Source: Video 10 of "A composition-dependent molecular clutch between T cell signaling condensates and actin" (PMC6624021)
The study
The authors examine how membrane condensates organised around the adaptor protein LAT interact with actin, using purified proteins on supported lipid bilayers and live Jurkat T cells.

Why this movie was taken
It shows the engineered condition in live cells. Grb2, a LAT condensate component, was fused to a doubled basic region of N-WASP (Grb2-Basic) to alter condensate adhesion to actin. A Jurkat T cell expressing Grb2-Basic-mCherry (magenta) and LAT-mCitrine (green) is activated on a bilayer coated with ICAM-1 and OKT3 (an antibody to the T cell receptor complex), which mimics an immunological synapse. Overlap of the two colours appears whitish. Actin is not shown. TIRF microscopy images the contact with the bilayer. Single merged panel, field about 35 µm wide, one frame every 5 s, printed clock 0 to 145 s, scale bar 5 µm. Cells expressing ordinary Grb2-mCherry are in a separate movie.

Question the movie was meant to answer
Where are LAT and Grb2-Basic located in the contact area, and what paths, if any, do the condensates follow over time?

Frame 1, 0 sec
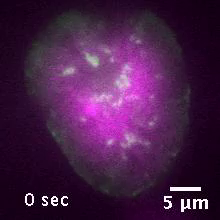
This Jurkat T cell is already well spread on the bilayer, about 26 by 30 µm, and has formed LAT condensates, so clock zero is probably not the start of activation. OKT3 engages the T cell receptor and ICAM-1 the integrin LFA-1. From other work, ZAP-70 then phosphorylates LAT, Grb2 docks on the phosphotyrosines, and partners such as SOS crosslink the complexes into membrane condensates. Actin normally flows inward from the cell edge, with contractile actomyosin arcs further in, and carries condensates toward the synapse centre. The N-WASP basic region binds actin filaments, so doubling it on Grb2 tests whether altered adhesion changes that transport.

LAT and Grb2-Basic coincide in irregular patches about 1–3 µm across, which shows that the fusion still joins LAT condensates. Their proportions differ, with the two patches nearest one flank relatively LAT-rich. Condensates lie mostly in the interior, several forming a broken arc around a Grb2-Basic-poor zone, rather than one compact central cluster. The outer lamella carries dim LAT and little Grb2-Basic. The broad interior haze of Grb2-Basic is probably a pool outside condensates, cytosolic or actin-bound; actin is unlabelled, and one frame cannot reveal paths.

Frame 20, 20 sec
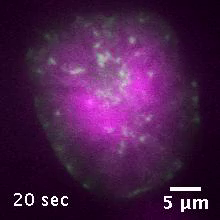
Condensates are being carried inward on most sides, so Grb2-Basic has not stopped transport here, but part of one flank also slides along the cell edge. The two LAT-rich patches and the lower group each shift about 1–2 µm in 20 s (roughly 50–100 nm/s), and the small condensates near the opposite flank about 1 µm or less, keeping LAT and Grb2-Basic together. Their paths point toward the Grb2-Basic-poor zone, which is therefore probably the synapse centre. Condensates bordering that zone move less, and some break into fainter speckles. Such convergence fits actin retrograde flow slowing toward the centre, though actin is unseen and these speeds alone cannot show how tightly the condensates grip it.

Between the LAT-rich flank and the lower group, rim puncta run obliquely instead. One covers over 3 µm, with 100–140 nm/s of its motion directed along the edge toward the LAT-rich flank. A lamella shearing sideways, or grip on actin arcs lying parallel to the edge, could produce this.

Small LAT puncta with little Grb2-Basic multiply around the rim, where the cell is also spreading at its flanks. They are probably newly activated clusters, although membrane folds at the edge could contribute. One appearing near the LAT-rich flank by 10 s has already moved about 1 µm inward and is gaining both LAT and Grb2-Basic.

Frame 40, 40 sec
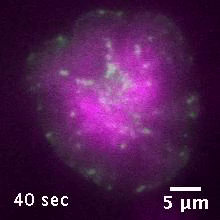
The condensates keep converging and the ring they form is closing on the synapse centre, but the LAT-rich flank now begins to swing sideways. The punctum that appeared at its rim has grown into a bright condensate carrying both proteins and travels about 2.7 µm in 20 s. One original LAT-rich patch follows the same course further in (about 2.5 µm), while the other (about 2.4 µm) has reached the centre's border as the large cluster at the inner end of a radial chain of smaller condensates. These speeds, roughly 120–135 nm/s, compare with nearer 1 µm in 20 s for the lower group.

Their paths run mostly inward until about 30 s, as expected for actin-driven transport. By 35–40 s the rim-derived condensate and the patch inside it gain about 160–180 nm/s of motion around the centre, exceeding their inward 90–130 nm/s. This runs opposite to the earlier slide along the neighbouring rim. The inward pull therefore continues beneath a sideways movement, caused probably by the lamella shifting or possibly by grip on actin arcs.

LAT and Grb2-Basic travel together. Nearer the centre, former arc condensates give way to a fine speckled cluster, probably through dispersal or partial disassembly, though loss of focus within the TIRF layer is possible. The Grb2-Basic haze still flanks this cluster instead of filling it. The lamella folds into a notch near the LAT-rich flank, and LAT-rich, Grb2-Basic-poor puncta persist around the rim.

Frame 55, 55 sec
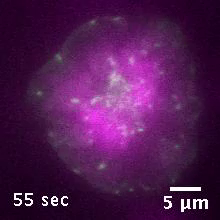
The flank bearing the LAT-rich condensates is now being dragged sideways, so they bend around the synapse centre while still closing on it. The outer one, which arose as a rim punctum, travels almost 5 µm in 15 s, speeding up to nearly 400 nm/s, but ends only about 1.5 µm nearer the centre. Its inward component holds at roughly 125–155 nm/s while motion around the centre climbs to about 350 nm/s, so a sideways sweep seems added to unchanged inward transport. The inner patch moves about 3 µm, tilts and reaches the central cluster's edge. A rim punctum and the lamellar notch sweep the same way as the notch smooths out, so that whole flank is probably shearing as its edge retracts. Actin flow at the edge of Jurkat cells on OKT3 and ICAM-1 has been measured at only 85–95 nm/s (PMC5778112), so ordinary retrograde flow is unlikely to explain the sweep.

Whole-cell drift or rotation cannot explain everything, because condensates on the opposite and lower flanks still head inward by about 1–2.5 µm, consistent with continuing actin-driven transport. LAT and Grb2-Basic stay together. The speckled centre persists without compacting, and Grb2-Basic haze still flanks it. Bright rim puncta become sparser, some having moved inward.

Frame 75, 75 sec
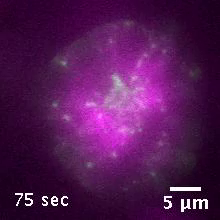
The sideways shear gives way to inward transport. The outer LAT-rich patch slides about 1 µm tangentially until 60 s, then runs nearly straight inward at about 150 nm/s. Condensates on the other flanks converge at similar speeds (roughly 2–3 µm in 20 s), so the shear was a passing local disturbance. Even speeds from all sides are hard to explain by whole-cell drift and fit continuing, still unseen, actin flow.

Two condensates, the inner LAT-rich patch and one at the opposite end of the centre, lose their separate outlines as they join the speckled central cluster. That makes incorporation a contributor there, alongside the dispersal I proposed. The cluster stays LAT-rich relative to Grb2-Basic, especially at its apex. Nearby, one condensate is drawn into a streak and others follow it in a radial file, suggesting a shared path or pulling force.

Rim puncta move inward with few replacements as the sheared flank retracts. One looks more Grb2-Basic-rich further in, consistent with later recruitment, although the surrounding haze could contribute.

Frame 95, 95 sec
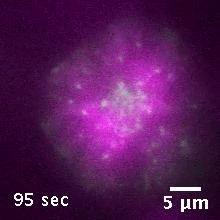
The periphery keeps feeding the synapse centre, and transport brakes at the cluster's border. Rim puncta travel about 2.5–4.5 µm inward in 20 s (roughly 130–220 nm/s) on smooth, slightly oblique paths. In contrast, the outer LAT-rich condensate, which began as a rim punctum near the start, slows from about 150 to 60 nm/s as it nears the cluster, rounding up from an elongated shape but staying distinct. Having moved inward at over 100 nm/s across most of the lamella, it brakes only within about 4 µm of the centre. This fits actin flow slowing toward the centre, as measured in other Jurkat synapses (PMC2912367), although crowding at the border could also brake condensates, and the cluster itself shifts about 1 µm.

The leading members of the radial file, including the streak, lose their outlines against the cluster, which rounds out to about 7–8 µm as its LAT-rich apex is drawn in. Continued incorporation therefore seems likely, though dispersal remains possible. One formerly LAT-rich rim punctum gains Grb2-Basic relative to LAT on the way in, supporting later recruitment, with haze still a caveat. Few rim puncta are replaced, but a new LAT-rich spot appears on the lower flank. Grb2-Basic haze still flanks the centre.

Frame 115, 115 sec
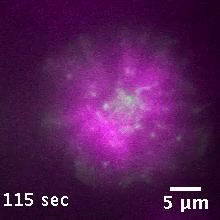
Transport continues on several flanks but slows near the synapse centre. Two puncta on one shared approach make the clearest case: the outer covers about 4 µm in 20 s (roughly 215 nm/s), the inner about 2 µm (roughly 110 nm/s), so the outer catches up until they nearly touch. The condensate that was braking at the cluster's border now creeps only about 0.5 µm and remains distinct. This fits an actin flow that slows inward, but a LAT-rich spot far out on the lower flank moves only about 1 µm, so distance from the centre is not the only control.

Along the radial file, LAT and Grb2-Basic form a continuous thread about 3–4 µm long, attached to the cluster's edge. The condensates have probably been stretched or joined along a shared actin track, although a membrane fold could look similar.

The cluster tightens to about 6–7 µm and stays LAT-rich, while Grb2-Basic haze becomes somewhat lopsided, strongest beside one border, and swallows the outlines of incoming condensates there.

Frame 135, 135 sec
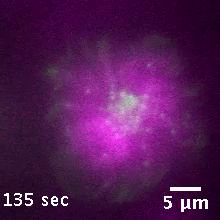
The synapse centre takes in another round of condensates. A condensate near the radial thread's flank closes in at about 150 nm/s, narrowing into a short radial streak at 125 s before reaching the central cluster's edge. A punctum on a neighbouring approach slows from roughly 180 to 100 nm/s as it meets the border, again fitting inward-slowing flow. The condensate that had been braking there loses its outline, probably by incorporation. The thread straightens, thins and shortens to little more than a spot at the cluster's edge, so its material was probably reeled in; a relaxing membrane fold remains possible.

Transport is uneven between flanks. A rim punctum beyond those approaches moves nearly 4 µm (about 190 nm/s), whereas spots on the lower and opposite flanks creep at only 60–75 nm/s. The lower lamella meanwhile spreads about 2 µm. Where actin growth pushes the edge outward, less of it may appear as inward flow, which could explain the slow spots. Stronger LFA-1 coupling is a less likely brake, because ICAM-1 did not slow actin flow in Jurkat cells (PMC5778112). The cluster hardly moves, arguing against whole-cell drift. LAT remains most concentrated at its apex, with Grb2-Basic haze still lopsided beside it.

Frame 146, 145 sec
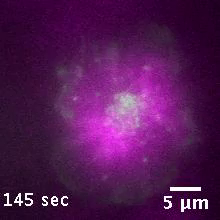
The synapse centre is still being fed as the recording ends. Two small condensates beside the LAT-rich apex close up by 140 s and lose their outlines against the cluster by 145 s, leaving its border smoother, probably through further incorporation.

Transport stays uneven. A punctum well inside one flank runs inward at about 160 nm/s while its Grb2-Basic contrast fades more than its LAT, so loss of Grb2-Basic is possible, though one weak time point cannot establish it. Another, nearer the rim, moves about as fast but obliquely, gaining only about 1 µm toward the centre as the edge there retracts about 1.5 µm. Puncta on the opposite flank cover 70–90 nm/s, and two others only about 50 nm/s. One lamellar lobe meanwhile spreads about 1.5 µm.

Overall, Grb2-Basic joins LAT condensates that travel mostly inward, with oblique detours where the edge shears or retracts. LAT stays concentrated centrally, flanked by Grb2-Basic haze. Doubling the basic region has not blocked transport here, but whether it alters paths or speeds needs the Grb2-mCherry cells and visible actin.

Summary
In this activated Jurkat cell, LAT condensates containing Grb2-Basic gathered from the periphery into the synapse centre. From other work, T cell receptor signalling phosphorylates LAT, Grb2 and its partners crosslink it, and inward actin flow moves the condensates. Actin is unseen here. At 0 s the condensates were scattered irregular patches, several in a broken arc. By 40 s they had converged on a speckled centre, while LAT-rich, Grb2-Basic-poor puncta dotted the rim. One flank did not move simply inward: its rim puncta slid along the edge during the first 20 s, then the flank swept the opposite way from about 35 to 60 s, and its condensates ran inward again by 75 s. One condensate could be followed from the rim (5 s) to the central cluster (about 125 s). Its inward speed stayed mostly near 100–160 nm/s while motion around the centre briefly reached 350 nm/s, and it nearly stalled about 3.5 µm from the centre. From 75 to 145 s, puncta commonly moved at 100–200 nm/s, several slowing near the cluster, while others crept at 50–90 nm/s. Many lost their outlines there, probably by incorporation, and the cluster rounded up and tightened. The centre itself shifted about 4 µm between 40 and 145 s, so speeds measured against the bilayer are approximate.

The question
The movie answers this partly. Location is clear: LAT and Grb2-Basic overlap in condensates throughout, first scattered (0 s), then converging (40–75 s) and concentrated in a LAT-rich central cluster (115–145 s). Grb2-Basic also forms a haze flanking that cluster, and new rim puncta carry little of it (40 s). Most condensates travel inward, but not always straight: rim puncta run along the edge (0–20 s), LAT-rich condensates bend around the centre (35–60 s), and one rim punctum runs obliquely (135–145 s). A shearing lamella probably contributes, because rim puncta and an edge notch sweep together with the condensates at 40–55 s. Abnormal grip on contractile actin arcs remains possible, since in the study's purified system Grb2-Basic condensates line actin filaments and gather with them as the network contracts. The Grb2-mCherry cell cannot settle this: its centre is already compact at clock zero. The study's LAT-tracking movie shows this same cell, so it is not an independent control.

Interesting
1. Grb2-Basic haze flanks the LAT-rich centre and becomes modestly lopsided (90–145 s). In the Grb2-mCherry cell, Grb2 is instead brightest at the centre and fades outward. Grb2-Basic may bind actin, which other work finds depleted at the synapse centre (PMC12936205). The cause is uncertain: this is one cell of each kind, and cytosol, expression level or uneven cell contact could produce it. Image F-actin and a cytosolic marker, match expression, and add latrunculin.

2. Rim puncta begin LAT-rich, and at least two gain Grb2-Basic relative to LAT on the way in (10–20 s and 55–95 s), although the condensate followed from the rim gained both in step. After 90 s, rim puncta carried less Grb2-Basic per LAT than those midway in, whereas in the Grb2-mCherry cell rim and inner puncta matched. Grb2-Basic recruitment may lag LAT clustering. Confidence is low to moderate, since the haze brightens inward too. Track background-corrected ratios in separate channels, with a phosphotyrosine-binding-dead SH2 mutant as control.

3. A file of condensates becomes a streak (75 s), then a continuous thread reaching the cluster (115 s), which shortens by 135 s. Actin may stretch and fuse deformable condensates along a shared track. Confidence is moderate for the shape change and low for the mechanism, because a membrane fold could look similar. Use a membrane dye, F-actin imaging, photobleaching and myosin inhibition.

